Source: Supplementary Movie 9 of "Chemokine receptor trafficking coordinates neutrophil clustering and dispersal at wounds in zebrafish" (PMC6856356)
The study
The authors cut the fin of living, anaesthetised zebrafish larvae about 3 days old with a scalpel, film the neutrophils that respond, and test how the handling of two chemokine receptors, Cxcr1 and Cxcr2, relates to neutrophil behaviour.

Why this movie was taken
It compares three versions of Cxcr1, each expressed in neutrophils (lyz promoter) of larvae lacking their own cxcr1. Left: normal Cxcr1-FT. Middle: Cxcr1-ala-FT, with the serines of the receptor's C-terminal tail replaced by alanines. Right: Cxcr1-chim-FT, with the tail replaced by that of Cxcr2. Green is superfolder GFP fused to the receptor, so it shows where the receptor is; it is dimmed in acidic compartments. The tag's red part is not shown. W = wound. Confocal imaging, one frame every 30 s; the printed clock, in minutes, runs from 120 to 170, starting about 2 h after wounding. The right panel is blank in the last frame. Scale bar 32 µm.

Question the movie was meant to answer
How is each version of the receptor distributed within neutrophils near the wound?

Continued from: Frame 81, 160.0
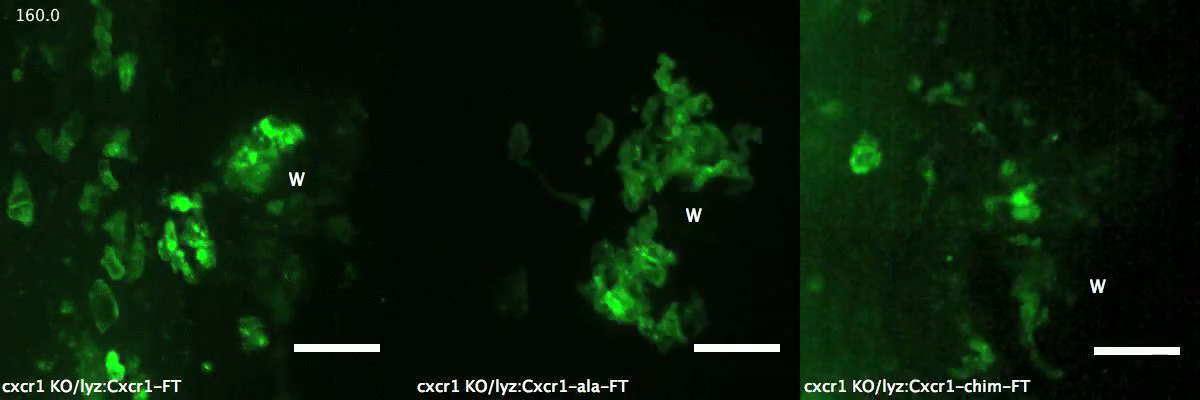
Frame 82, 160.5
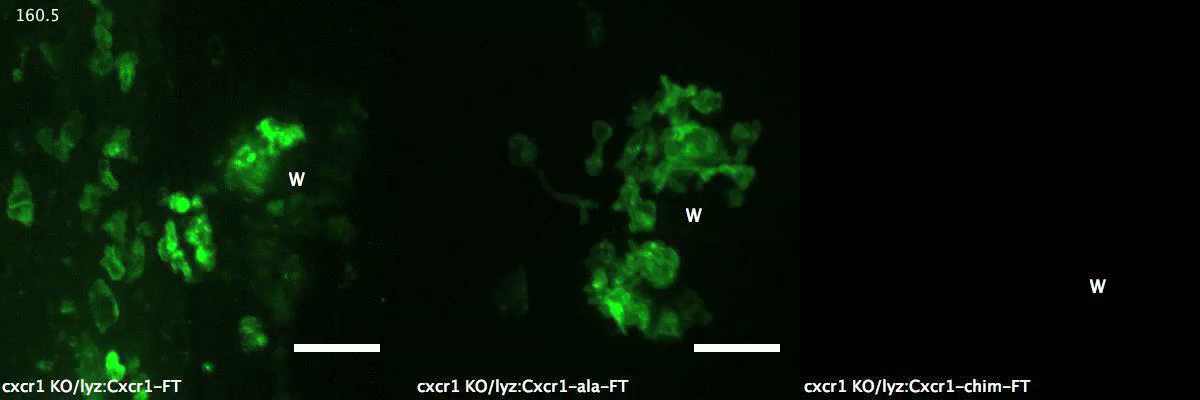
Cxcr1-ala neutrophils remodel within 30 s: the column reaching up from the lower group is replaced by a rounded mass, while a short group of cells now hangs from the upper group into the gap, so cells have crossed or changed sides. The rest of the upper group loosens into knobbly cells, several with bright edges around darker interiors. A cell beside it pinches into a dumbbell. The thin strand persists: its tip forks and reaches slightly toward the swarm while the rounded body, edged with receptor, barely moves. This fits a leading edge exploring ahead of a lagging rear, though two touching cells remain possible.

Normal-Cxcr1 neutrophils change little, and spots persist beside the wound while many cells farther back keep outlines. Blankness in the chimera panel marks the end of its data, not receptor loss.

Overall, the movie favours surface-weighted Cxcr1-ala and mixed normal Cxcr1, more vesicular near the wound, probably because tail serines promote internalisation. Chimera distribution stays unresolved, apart from one stationary edged cell.

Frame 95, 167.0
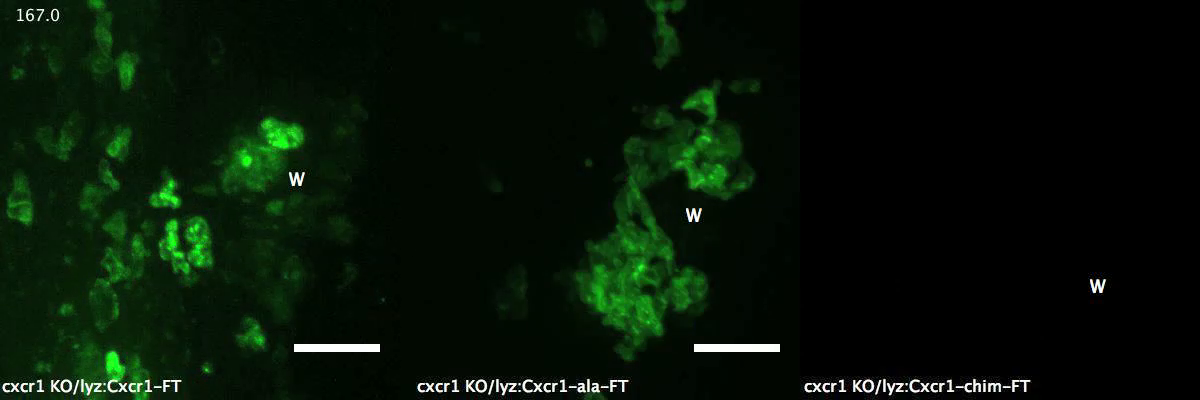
Cxcr1-ala neutrophils rebuild their continuous arc, then shift its weight toward the lower group. A middle cluster separates from the upper group at 161.5, but bridging cells reconnect it by 162.5-164, and the join lasts for several minutes. By 167 only narrow, stretched cells link a smaller upper group to an enlarged lower mass, probably because bridging cells crawled down toward a shifting local attractant. The outlying cell's rounded body leaves its place by 162.5 as its strand shortens toward the swarm; this favours one cell with a lagging rear over two touching cells. More elongated cells enter alongside the upper group from 165, so recruitment continues. Receptor still follows many edges and thin processes, although packing again hides interiors and adds bright points.

Normal-Cxcr1 neutrophils keep their spots near the wound. The bright wound-side cell compacts, a small cell above the beaded group becomes knobbly, and most cells farther back stay put. The chimera panel provides no further data.

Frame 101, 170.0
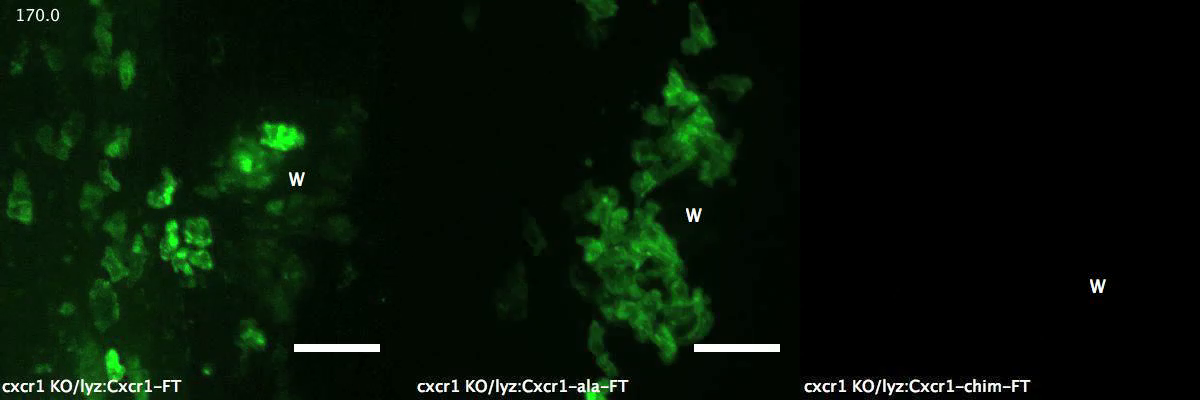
Cxcr1-ala neutrophils are still breaking and remaking contacts as the movie ends. The narrow link tapers and parts by 168, leaving a spike that shortens into the lower group within about a minute, so at least those bridging cells did go downward. Lower cells then spread back toward the gap while the upper group draws out a process or small cell, and the groups meet again by 170. A cell from farther along the fin merges into the upper group, consistent with continuing attraction. A rounded cell briefly apart from the lower group at 168 shows a bright edge around a darker interior, again favouring surface receptor, before neighbours obscure it.

Among normal-Cxcr1 neutrophils, the small cell above the beaded group extends a thin process at 168-168.5 and withdraws it by 169, probably brief probing. The beaded group opens into a rosette of separate cells with both edges and spots, so its receptor remains mixed rather than purely vesicular.

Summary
Neutrophils crawl to wounds guided partly by chemokines that Cxcr1 senses at the cell surface. In many chemokine receptors, phosphorylation of the C-terminal tail promotes endocytosis, which limits further sensing. All three panels already had neutrophils near the wound at 120.

Cxcr1-ala neutrophils stayed mobile throughout. Their groups joined by 132, parted by 133, formed an arc by 144-144.5, parted at 147.5-148, 157.5 and 168, and met again at 170. Cells kept arriving, so a shared or neighbour-derived attractant probably acted, though contact could contribute. Receptor usually followed edges and thin processes.

Normal-Cxcr1 neutrophils were more mixed: most outlined cells sat still in the trunk tissue behind the fin, probably the caudal haematopoietic tissue, while wound-side cells carried persistent spots. Recruits merged with the wound-side clump at about 133 and 140, and the second, very bright, left its body by 145. The beaded group opened into separate cells by 170, showing both edges and spots.

Chimera neutrophils crawled, paused and converged midway along the wound by 160, before their data ended at 160.5.

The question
The movie answers this partly. Normal Cxcr1 is mixed: outlines predominate in the trunk, and spots suggest vesicles near the wound (120, 132, 134, 141), but edges remain there too (170). In another movie of this study, a trunk neutrophil's normal Cxcr1 changes from outline to spots as it mobilises, which fits. Cxcr1-ala looks surface-weighted, best seen where cells separate (134, 158, 168). Its bright points persist at similar density when the mass loosens (144-146), so some internal receptor remains possible. The chimera is unresolved: one stationary cell kept an edge (120-160), but it lies in the trunk, and moving cells rarely showed rims. Tail serines probably promote internalisation, but without a membrane marker, and with acid-dimmed GFP, the movie cannot measure surface fraction.

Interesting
1. Cxcr1-ala groups repeatedly split and rejoin within minutes. Persistent receptor might prolong responses to shifting attractant from neighbours. The movement is clear; the cause is uncertain, because chimera cells also rearrange quickly, and wound size and cell number may differ. Track cells in many matched larvae, then block Cxcl8 or leukotriene B4 signalling.

2. Outlined normal-Cxcr1 cells in the trunk, including the large oval one, hardly move for 50 min while others crawl in the fin. They may not sense enough ligand to internalise receptor or migrate, or may be another lyz-expressing cell type. Immobility is clear; identity is not. Add neutrophil and macrophage markers, then supply Cxcl8 locally and watch receptor and movement.

3. The stationary chimera cell keeps an edge that moving chimera cells mostly lack. Receptor location may vary with activation, but its place in the trunk, cell type, motion blur, low expression or overlap could explain it; confidence is low. Co-express a membrane marker, measure the membrane-to-interior ratio against speed in trunk and fin, and use the tag's red part to reveal receptor in acidic compartments.

